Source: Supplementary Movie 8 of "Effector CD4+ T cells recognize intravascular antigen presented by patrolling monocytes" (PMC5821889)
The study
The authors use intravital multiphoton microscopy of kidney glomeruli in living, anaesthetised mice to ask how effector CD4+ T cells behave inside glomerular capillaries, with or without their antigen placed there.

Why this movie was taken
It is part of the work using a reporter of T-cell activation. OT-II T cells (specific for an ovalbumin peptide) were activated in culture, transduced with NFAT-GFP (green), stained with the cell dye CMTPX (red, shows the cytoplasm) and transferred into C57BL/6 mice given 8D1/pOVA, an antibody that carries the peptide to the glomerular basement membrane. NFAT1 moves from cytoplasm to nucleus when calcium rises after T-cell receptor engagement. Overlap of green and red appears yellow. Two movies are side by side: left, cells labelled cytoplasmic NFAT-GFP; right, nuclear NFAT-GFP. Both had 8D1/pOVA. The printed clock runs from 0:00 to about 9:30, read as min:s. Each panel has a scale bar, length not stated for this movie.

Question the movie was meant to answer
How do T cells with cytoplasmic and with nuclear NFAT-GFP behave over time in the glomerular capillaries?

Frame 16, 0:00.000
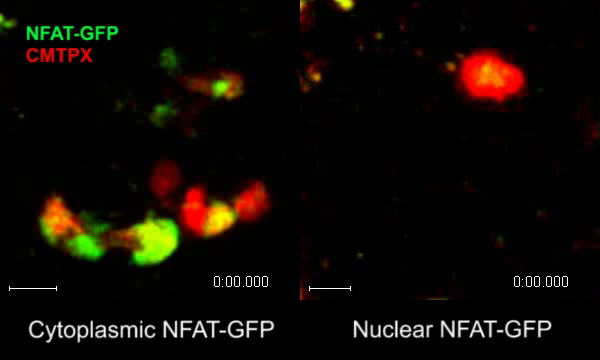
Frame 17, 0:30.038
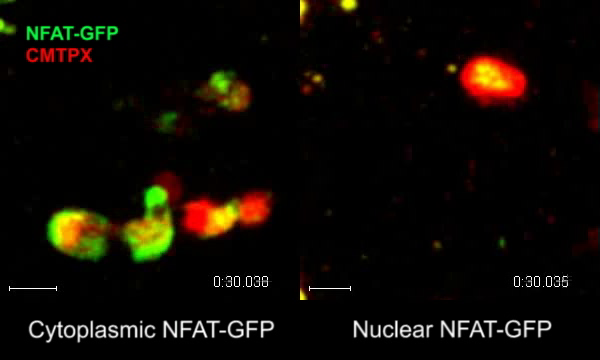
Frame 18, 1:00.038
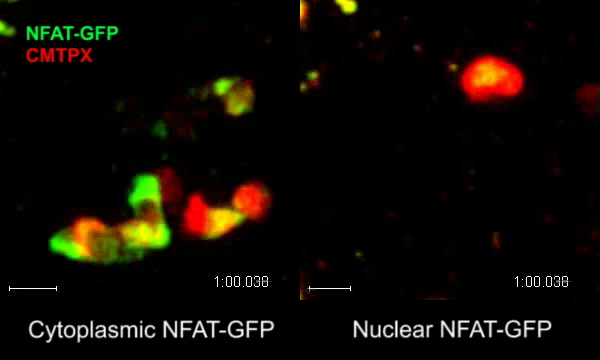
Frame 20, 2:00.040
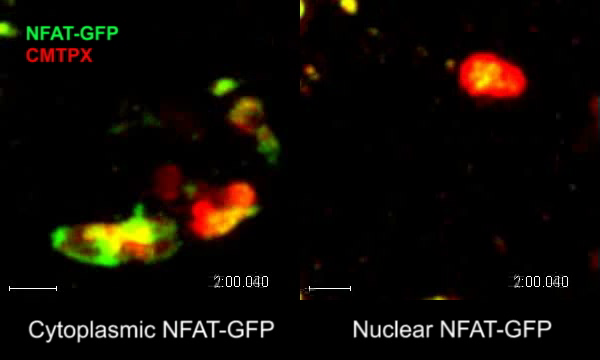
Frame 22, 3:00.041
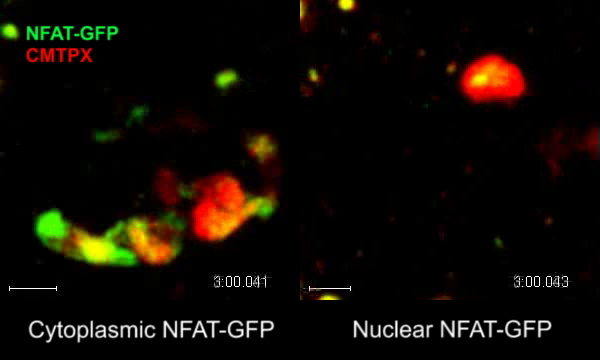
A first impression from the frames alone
The reporter may hide the same kind of protrusion in the nuclear-NFAT cell that it reveals in the cytoplasmic-NFAT cells. Seen: the most dramatic protrusions in the cytoplasmic panel (1:00-1:30, 5:30-6:00, 7:00, 9:30) are bright in NFAT-GFP and almost empty of CMTPX. The nuclear-NFAT cell shows only small CMTPX-containing lobes. Inference: if NFAT-GFP is in the nucleus, a CMTPX-poor protrusion would carry neither label and be nearly invisible. The difference in shape activity could therefore be partly a detection artefact. The lack of displacement of the nuclear-NFAT cell body is not affected. Nothing in the background raises this coupling between signalling state and protrusion visibility.

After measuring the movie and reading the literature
Could a T-cell activation marker hide cell protrusions?
Moving T cells in this movie push out bulges that are bright in the activation marker and faint in the whole-cell dye, yet the one arrested cell still changes shape less than they do when judged by the dye alone, so the marker is unlikely to create the whole difference, although faint bulges on that single cell cannot be excluded.

Two tests that would settle this cannot be run here: a membrane label, and more than one nuclear-NFAT cell. Everything below rests on one movie and one such cell.

Effector T cells with cytoplasmic NFAT-GFP push out lobes that are bright green and weak in CMTPX. This is seen: a region of this kind occurs in 20 of 20 frames and one of at least 500 pixels in 8 of 20. Five large lobes have mean red of 49-62 beside bodies near 200. Most are dye-poor rather than empty, although one tip falls to about 26. A similar lobe is in Fig. 4d and Supplementary Fig. 3e. Why CMTPX is weak there is untested.

The first reader's logic is sound: once the reporter enters the nucleus, CMTPX alone outlines the cell, as Supplementary Fig. 3a shows. The further suggestion, that this explains part of the difference in shape activity, gains little support. With CMTPX alone and separable left objects, change between frames exceeded the nuclear cell's maximum in 11 of 11 comparisons at R>50, 14 of 16 at R>100 and 26 of 27 at R>150. These are repeated measures of few objects, some containing more than one cell. High thresholds test the dye-bright body and leave out the dim lobes. No lobe-sized feature joins the nuclear cell in 20 of 20 frames, and none was seen at high gain in the 16 viewed.

Several results count against a firm answer. Red signal from real left lobes, pasted against the nuclear cell, was found in 773 of 781 placements without bleed correction, but 568 of 781 if 10% of green leaks into red and 400 of 781 at 17%. Leakage is unmeasured. The lowest left-hand shape changes belong to a GFP-poor, CMTPX-bright object, and a GFP-negative round object also stays put, so brightness or expression may contribute. At R>25 the cluster contrast is smaller, 0.225 against 0.111. Panels are clipped and saturated, and a green body at 9:30 may be a separate cell.

The paper reports migratory versus static behaviour and reporter location, but I found no protrusion score and no comment on visibility. The nearest other paper opened images lymphocyte protrusions with LifeAct-GFP without an activation reporter (PMC6581778). A key NFAT-GFP paper was unavailable, so novelty is weakly tested. What remains is a modest methods caution, valid in principle and probably not the main reason for the difference in this movie.

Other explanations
1) CMTPX-poor lobes hidden on the nuclear cell (about 20%). For: reporter loss from cytoplasm is shown in vitro (Suppl. Fig. 3a), and the sensitivity test is mixed. Pasting the red signal of 5 real left lobes against the right cell, counted as found only if larger than any natural feature (R>20): 773 of 781 with no bleed correction, 616 of 781 at 0.08, 568 of 781 at 0.10, 488 of 781 at 0.13, 400 of 781 at 0.17 (at R>25, 705 of 781 down to 365 of 781). Earlier placements that did not always touch the cell gave lower rates. Against: no such feature in 20 of 20 frames, and the right cell's brighter displayed dye should make its lobes brighter than those pasted (inference; scaling unknown). 2) Some green lobes are separate GFP-bright, CMTPX-dim cells touching others (about 10% as main account; plausible for the round body in frame 35). Not resolvable without z-stacks. 3) Expression, brightness or crowding differences between panels, not NFAT state, explain the contrast (about 5% as sole account); the GFP-poor object above is evidence for a contribution. Saturation alone is unlikely: red ranges 43-229 at equal saturated green in one frame.

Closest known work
Nearest opened: PMC6581778, LifeAct-GFP lymphocytes in vivo; protrusions form and collapse and shape is rendered from the LifeAct signal. Same: protrusion imaging depends on the label. Different: naive lymphocytes at lymph node venules, no NFAT reporter. PMC5821889 (source, opened): same cells, static vs migratory only. PMC6743022 (opened): introduction says motile kinapses suffice for nuclear NFAT translocation; not about visibility. PMC3582823 (Marangoni 2013, NFAT memory) not available. PMC4702216 seen in search only. What is left as new is only the caution that reporter location and protrusion visibility are coupled in NFAT-GFP/CMTPX data.

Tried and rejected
Cluster-versus-cell shape change (0.318 vs 0.089 at R>100) rejected as the main test because several touching cells inflate it; replaced by single separable objects. Red-only coverage of 96% of the left outline not used as proof, since bleed-through may contribute. First injection test overlapped the cell and had no natural false-positive bar; the next two could leave lobes detached; replaced by a check. Label text as a bleed control failed: its own colour is tinted (R about 27, B about 74). Gain 6-8x showed a smooth rim, compression blocks and one speck only. Movies 2 and 7 have no NFAT reporter.

